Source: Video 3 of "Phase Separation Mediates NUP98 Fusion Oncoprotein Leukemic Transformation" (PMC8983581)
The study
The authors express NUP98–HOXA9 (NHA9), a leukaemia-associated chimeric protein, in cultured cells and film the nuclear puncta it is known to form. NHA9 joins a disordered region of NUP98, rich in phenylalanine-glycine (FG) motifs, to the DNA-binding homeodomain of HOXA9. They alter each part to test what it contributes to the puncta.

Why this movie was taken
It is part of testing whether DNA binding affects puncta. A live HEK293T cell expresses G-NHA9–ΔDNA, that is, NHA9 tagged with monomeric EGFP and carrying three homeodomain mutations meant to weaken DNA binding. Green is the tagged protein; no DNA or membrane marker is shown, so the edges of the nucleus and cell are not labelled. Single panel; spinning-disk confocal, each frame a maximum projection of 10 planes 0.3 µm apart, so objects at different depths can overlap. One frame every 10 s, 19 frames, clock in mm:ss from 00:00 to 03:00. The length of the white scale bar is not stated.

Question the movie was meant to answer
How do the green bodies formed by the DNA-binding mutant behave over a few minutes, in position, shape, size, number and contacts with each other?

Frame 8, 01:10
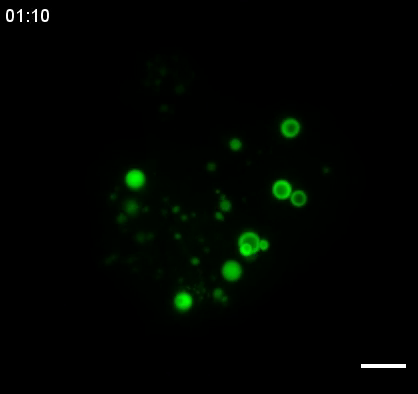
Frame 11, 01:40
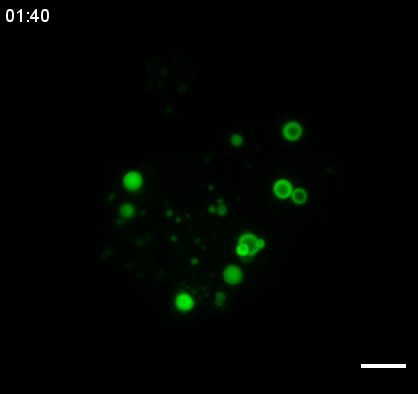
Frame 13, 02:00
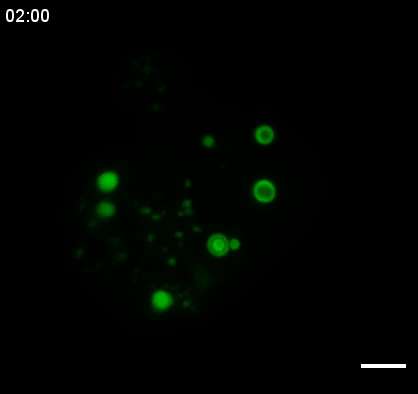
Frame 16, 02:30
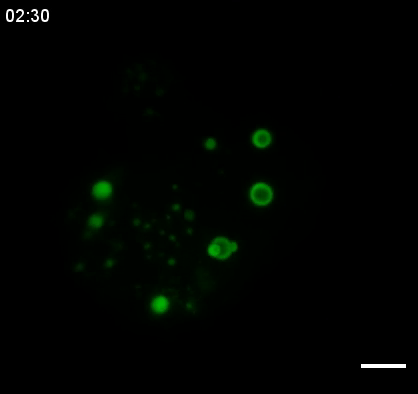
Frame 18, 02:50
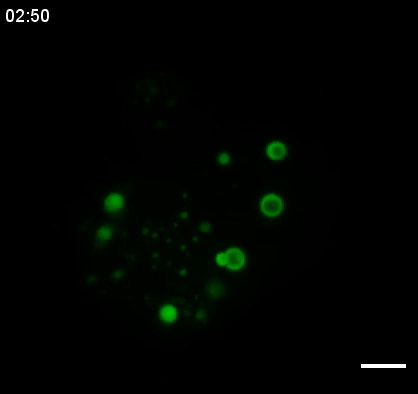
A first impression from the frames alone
Two hollow G-NHA9–ΔDNA bodies fuse into one shell with a single core. At 01:40 there are two shells, each with its own dim core. At 01:50 they overlap, with a bright partition between the cores, and at 02:00 there is one round shell with one core. Both the protein-rich rim and the protein-poor interior therefore seem to merge within about 10 s. By eye, the outer diameter is close to that expected from adding the two volumes. Inference: the core behaves as a fluid phase with its own interface rather than a rigid inclusion, because solid cores should remain two. A multi-layer condensate would behave this way. The background does not mention hollow bodies or say what fills them.

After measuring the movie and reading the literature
Two hollow protein droplets merge into one
In one event in one cell, two hollow droplets of a DNA-binding-deficient leukaemia fusion protein touch and become one larger hollow droplet of the summed outer volume, an event the authors already show as still images, apparently without commenting on the hollow centres.

Some needed tests cannot be run: the movie has no single planes, no faster frames and no marker for the core. One that could be run through a model, conservation of core volume, came out against the simplest reading. What follows rests on one fusion in one cell.

Two neighbouring green bodies on the cell's outer flank do fuse. For 100 s each is a steady ring, with outer radii of about 9.5 and 8.1 px. At 01:40 their centres are 17.6 px apart, the sum of their radii. At 01:50 they share one outline with two dim cores and a partition. The partition is dimmer than the rim that faced the neighbour before (148 against 179), while the far rim is 166, then 176. Overlap alone should not remove light from a maximum projection, but this is one line profile in a frame taken during movement. At 02:00 there is one near-round body, still with two very shallow minima; a single minimum is present in all six later frames.

The scene jumps by about 25 px and changes focus between 01:50 and 02:00, so one ring might have left the slab. But the survivor is larger than either parent. Its outer radius (11.25-11.75 px) fits adding the volumes (11.2 px), not adding areas (12.5 px). A blurred, projected shell model gives 10.0 um3 before and 9.8-10.6 after (pixel size inferred). A third ring that never fuses keeps its size. A solid sphere would not look hollow in this model.

The interpretation is partly supported. Merged fluid interiors are the likely inference, but trapped cytoplasm or nucleoplasm would behave alike. Nothing identifies the core or shows it to be a separate condensed phase. The fitted core grows, from about 1.1 to 2.0-2.3 um3 with an empty core, and the shell shrinks somewhat; focus and model choice may cause this, so I claim neither swelling nor conservation.

The authors have the event: Supplementary Figure 2B shows these two rings at 0, 1:40, 1:50, 2 and 3 min, cited as fusion. I found no comment on the hollow interiors.

None of four other movies repeats it. Movie 2, the same mutant, shows solid puncta fusing; movie 4 has rings but 5-min sampling. Fusion of hollow condensates in living cells is known for TDP-43 anisosomes, and inferred for poly-PR. The original anisosome paper could not be opened. This is a real fusion, already pictured, with a modest, apparently undescribed feature.

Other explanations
1) One ring leaves the slab or hides behind the other: about 3%. For: jump and defocus between frames 12 and 13. Against: the survivor is larger than either parent by the summed outer volume, and the control ring keeps its size.
2) Hollowness is optical or a projection effect: about 5%. A blurred solid sphere gives centre/peak 1.0 in the model, a shell 0.54-0.63, as measured; Fig 2A and Supp Fig 2D also show dim-centred bodies.
3) The protein coats membrane vesicles or lipid droplets: about 10%. Against: thick fitted wall (about 0.45-0.6 um) and volume rather than area scaling. A thickly coated lipid droplet is not excluded.
4) Rigid cores moved together and look single: about 5%. For: two shallow minima still in frame 13. Against: one minimum in 6 of 6 later frames, although at 0.11 um/px two small cores stacked in depth could look like one.
5) Core swelling or shell relaxation after fusion: about 30% as an added process. For: fitted core and ring radius exceed the conserved-core prediction. Against: model-dependent and confounded with the focus change.

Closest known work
Nearest paper opened: PMC13081914, TDP-43 2KQ anisosomes, hollow rings with a liquid HSP70-rich core, fuse with each other under leptomycin B in live imaging (TDP-43 puncta also under pladienolide B). Same: hollow condensates fuse in living cells. Differs: other protein, drug-treated cells, core identified; a preprint later than the source. Left as new: only the protein, and a measured outer volume for one event.
PMC8983581 (source, opened): same event pictured and called fusion; hollow cores not discussed in the passages searched.
PMC8286096 (Yu 2021, Science; could not be opened): cited as the origin of anisosomes; whether it shows core merging is unverified.
PMC11465050 (opened): poly-PR hollow nuclear condensates, proposed to fuse into larger hollow spheres when rRNA is depleted; inferred from size and number.
PMC12594852 (opened): FUS-ERG forms hollow co-condensates with specific DNA in vitro; differs, since here DNA binding is weakened.
PMC8894376 (search abstract only): hollow prion/synuclein/RNA condensates.

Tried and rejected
Loss of one ring by focus (rejected by summed volume and control ring). Mere overlap at 01:50 (disfavoured, not excluded, by the dimmed partition). Vesicle-like area conservation (predicts 12.5 px; measured 11.25-11.75). Core-volume conservation (came out against, model-dependent). Rim mixing: the fused rim is uneven (max/min 1.4-1.6) but so is the control (1.3-1.6), so no mixing time can be given. Total projected brightness was not used, because a maximum projection does not conserve it. Saturation and repeated frames checked and excluded. One script failed and was rerun corrected.

